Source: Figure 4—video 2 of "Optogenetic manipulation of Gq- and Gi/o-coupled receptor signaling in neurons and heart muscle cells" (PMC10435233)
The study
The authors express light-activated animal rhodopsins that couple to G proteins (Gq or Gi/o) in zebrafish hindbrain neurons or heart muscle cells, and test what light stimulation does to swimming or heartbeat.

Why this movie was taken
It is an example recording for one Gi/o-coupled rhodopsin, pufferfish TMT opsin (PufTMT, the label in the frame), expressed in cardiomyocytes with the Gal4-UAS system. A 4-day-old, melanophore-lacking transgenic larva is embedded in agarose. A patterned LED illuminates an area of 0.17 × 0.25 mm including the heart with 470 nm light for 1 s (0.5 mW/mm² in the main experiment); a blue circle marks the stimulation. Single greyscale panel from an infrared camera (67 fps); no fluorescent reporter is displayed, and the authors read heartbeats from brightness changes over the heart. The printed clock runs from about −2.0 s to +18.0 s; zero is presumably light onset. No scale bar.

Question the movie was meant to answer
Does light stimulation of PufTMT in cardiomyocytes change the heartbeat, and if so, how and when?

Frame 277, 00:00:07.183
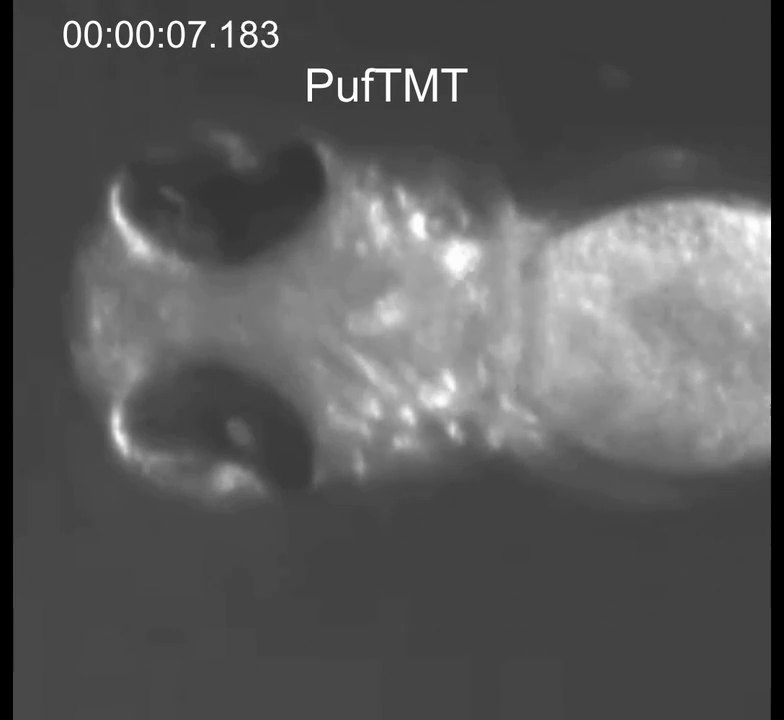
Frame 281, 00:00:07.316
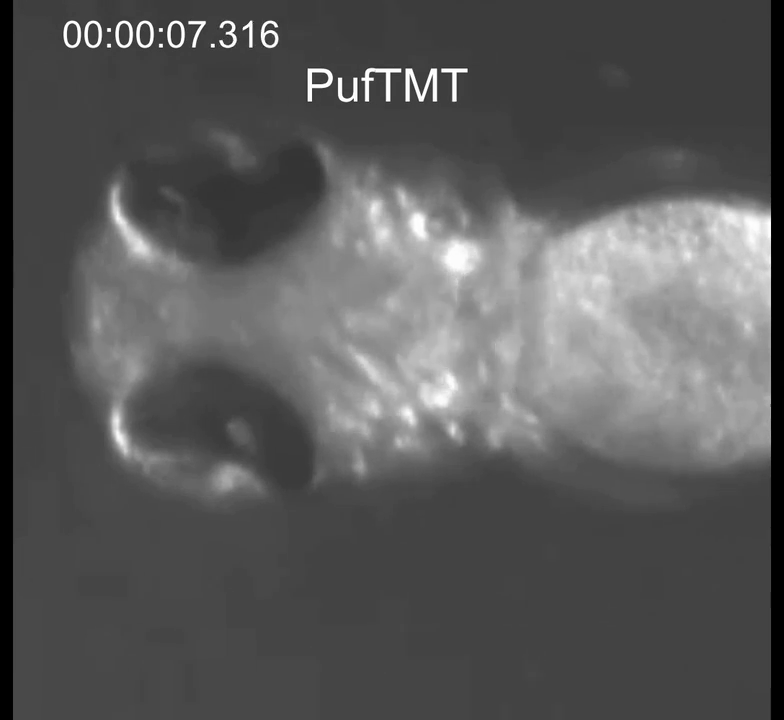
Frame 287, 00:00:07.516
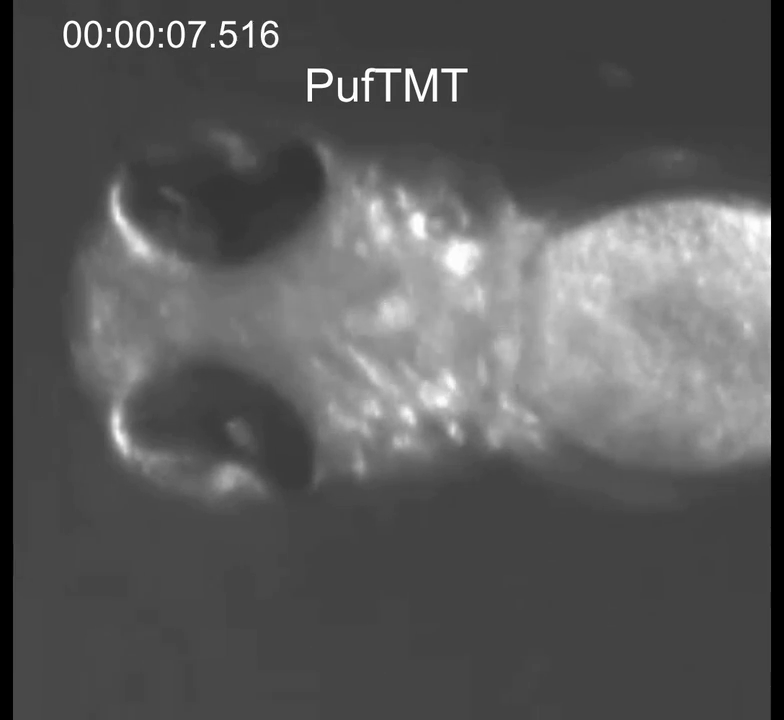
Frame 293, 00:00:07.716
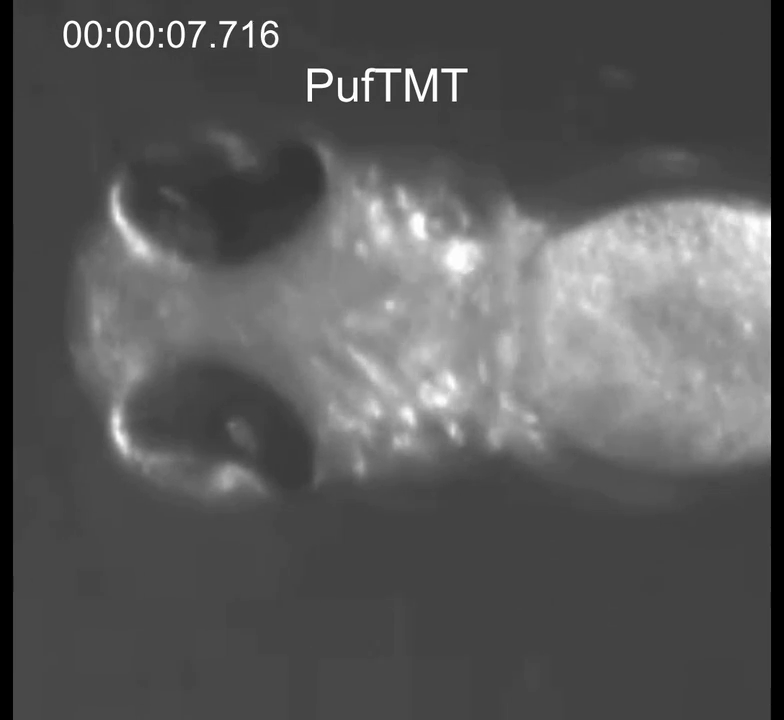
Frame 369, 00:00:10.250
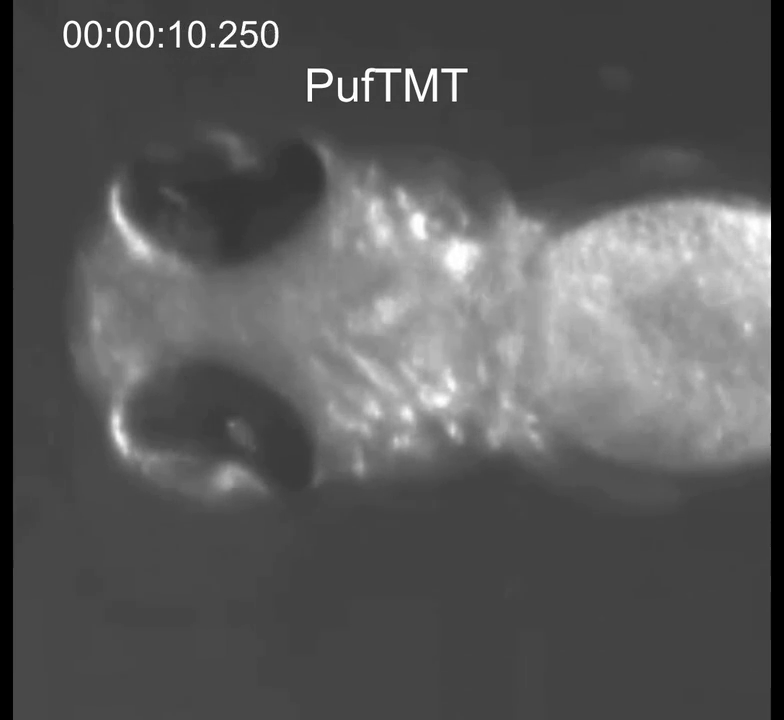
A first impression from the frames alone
The fastest recovered interval comes right after the longest arrest, and later beats are not faster. The shortest clearly measured interval after the arrest is the first one, about 0.33 s at 7.25-7.58 s. Intervals then lengthen to about 0.47 s and sit near 0.4 s throughout the second bout, against 0.23 s before light. If a single Gi/o brake were fading, the second bout should be faster than the first. Bout length and within-bout rate therefore seem to recover separately. Possible causes (inference): rebound from hyperpolarisation-activated HCN current after the long arrest, early GIRK decay with slower cAMP recovery holding the rate down, or fatigue of the pacemaker with use. Sampling near 0.033 s limits precision on each interval.

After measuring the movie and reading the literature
Light-stopped fish heart restarts in short beat groups
After a flash stops the heart of this one fish larva, beating comes back in short groups at a similar slow pace, but the first restarted interval is the shortest in only one of three groups.

The tests this idea needs most cannot be run here: intervals across trials, HCN block, and a cAMP or GIRK readout. The evidence is one larva and one trial.

A one-second flash on a heart carrying the Gi/o-coupled opsin PufTMT stops it for over six seconds. The first reader noticed that when beating returns the first interval is the shortest and later beats are no faster, and proposed rebound, two-speed recovery or fatigue.

I timed beats from three heart regions. Before light the heart beats every 0.235 s (SD 0.018 s). The first bout has four beats, with intervals of about 0.34, 0.37 and 0.47 s. After a 3.9 s pause the second has eight: about 0.44-0.52, 0.37, 0.35, 0.38, then 0.40 s. The bouts are real, each is slow, and the second is not clearly faster: means 0.395 and 0.393 s.

The headline fails as a rule: the first interval is the shortest in only one of three bouts. In the second it is the longest, and so too in the third, which the paper's Fig. 4B plots for this same recording (about 0.50 then 0.34 s, by eye). Intervals near 0.34 s occur in all three bouts. Allowing for timing error, bout one's first interval is the overall shortest in 54% of draws: a tie with the best of bout two, neither proved nor disproved.

HCN rebound predicts a fast restart after each pause and is disfavoured, although a rebound special to the longest arrest survives. Slowing within bouts is hinted at in both measured bouts and counts somewhat against my preferred account: a pacemaker near threshold that switches between silence and slow firing as Gi/o-GIRK drive fades. That account is inference. Its nearest precedent is carbachol, which slows mouse sinoatrial cells and makes them fire in episodes (PMC7641277). Group beating in frog heart dates to Luciani in 1873 (PMC11604727).

None of five other movies can test the claim. LamPP gives isolated contractions, MosOpn3 movements cannot be scored, and six of six non-drug Fig. 6 panel-trials show no clear resumed bout by 6 s. The barium-treated heart keeps beating; the PTX panel is ambiguous.

The authors plot the bouts in Fig. 4B and describe gradual recovery; their averages smooth bouts away. Fig. 5 was not opened.

What remains is small: pauses shorten while the within-bout rate stays near 60% of normal in two measured bouts, though bout length is not monotonic. The original 67 fps traces across the 24 PufTMT trials would settle it.

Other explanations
1. HCN rebound after a long arrest: predicts a short first interval after each arrest. Against: 2 of 3 arrests (3.9 and 2.8 s) are followed by the longest interval of their bout. For: the longest arrest (about 6.6 s) is followed by bout 1's shortest; a rebound needing a long arrest is not excluded. About 7%. Needed test, HCN block, cannot be run.
2. Two-component recovery (GIRK fast, cAMP slow): compatible with unchanged within-bout rate, untested; needs a cAMP reporter. About 20%.
3. Use-dependent slowing within a bout. For: bout 1 goes 0.34 to 0.47 s, bout 2 drifts 0.35 to 0.40 s, each then stops. Against: bouts 2 and 3 start slow. About 25%, can coexist with the main explanation.
4. Exit or conduction block (Luciani/Wenckebach grouping). Against: no beat-sized signal in the pauses. For: small sinus motion could be missed, and slight movement at about 10.8-11.3 s is unexplained. About 10%.
5. Mechanical effect: the first contraction of the overfilled heart looks different at 12.3 and 17.9 s and may shift its apparent time by about 0.05 s. Even the smallest estimate, 0.44 s, is the longest of bout 2.
6. Movement artefact: unlikely, since bouts appear in all three heart regions, with opposite signs.

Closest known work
Nearest: PMC7641277 (opened): carbachol slows mouse sinoatrial cells, then gives episodic firing with non-firing states. Same: inhibitory receptor drive turns steady pacing into slow episodes with silent gaps. Differs: single mouse cells and a drug. Left as new: only a descriptive instance in one zebrafish larva recovering from an opsin-driven arrest, already plotted in Fig. 4B.
PMC8721037 (opened): Gi cone opsin in mouse ES-cell cardiomyocytes, 50% frequency recovery in about 0.8 s; in the passages read, no bouts or interval series.
PMC11604727 (opened): credits Luciani (1873) with group beating in the isolated frog heart; different cause.
PMC4337365 (opened): review; cholinergic stimulation raises mean beat interval and its variability, and discusses long sinus pauses.
PMC5830425 (abstract only): with HCN4 knockdown, vagal stimulation gives complete sinus pause.

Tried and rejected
Whole-heart PCA and frame difference mix movements, so local regions were used for timing. First passes over the fig6 movies were swamped by an edge frame or by the drawn stimulus circle and redone without them. One load of fig6-video1 failed for memory. fig4-videos 1 and 3 and fig5-video2 gave no interval series. Bout 3 came from Fig. 4B because the movie ends as it starts. My earlier draft said five non-drug panel-trials; the count is six.

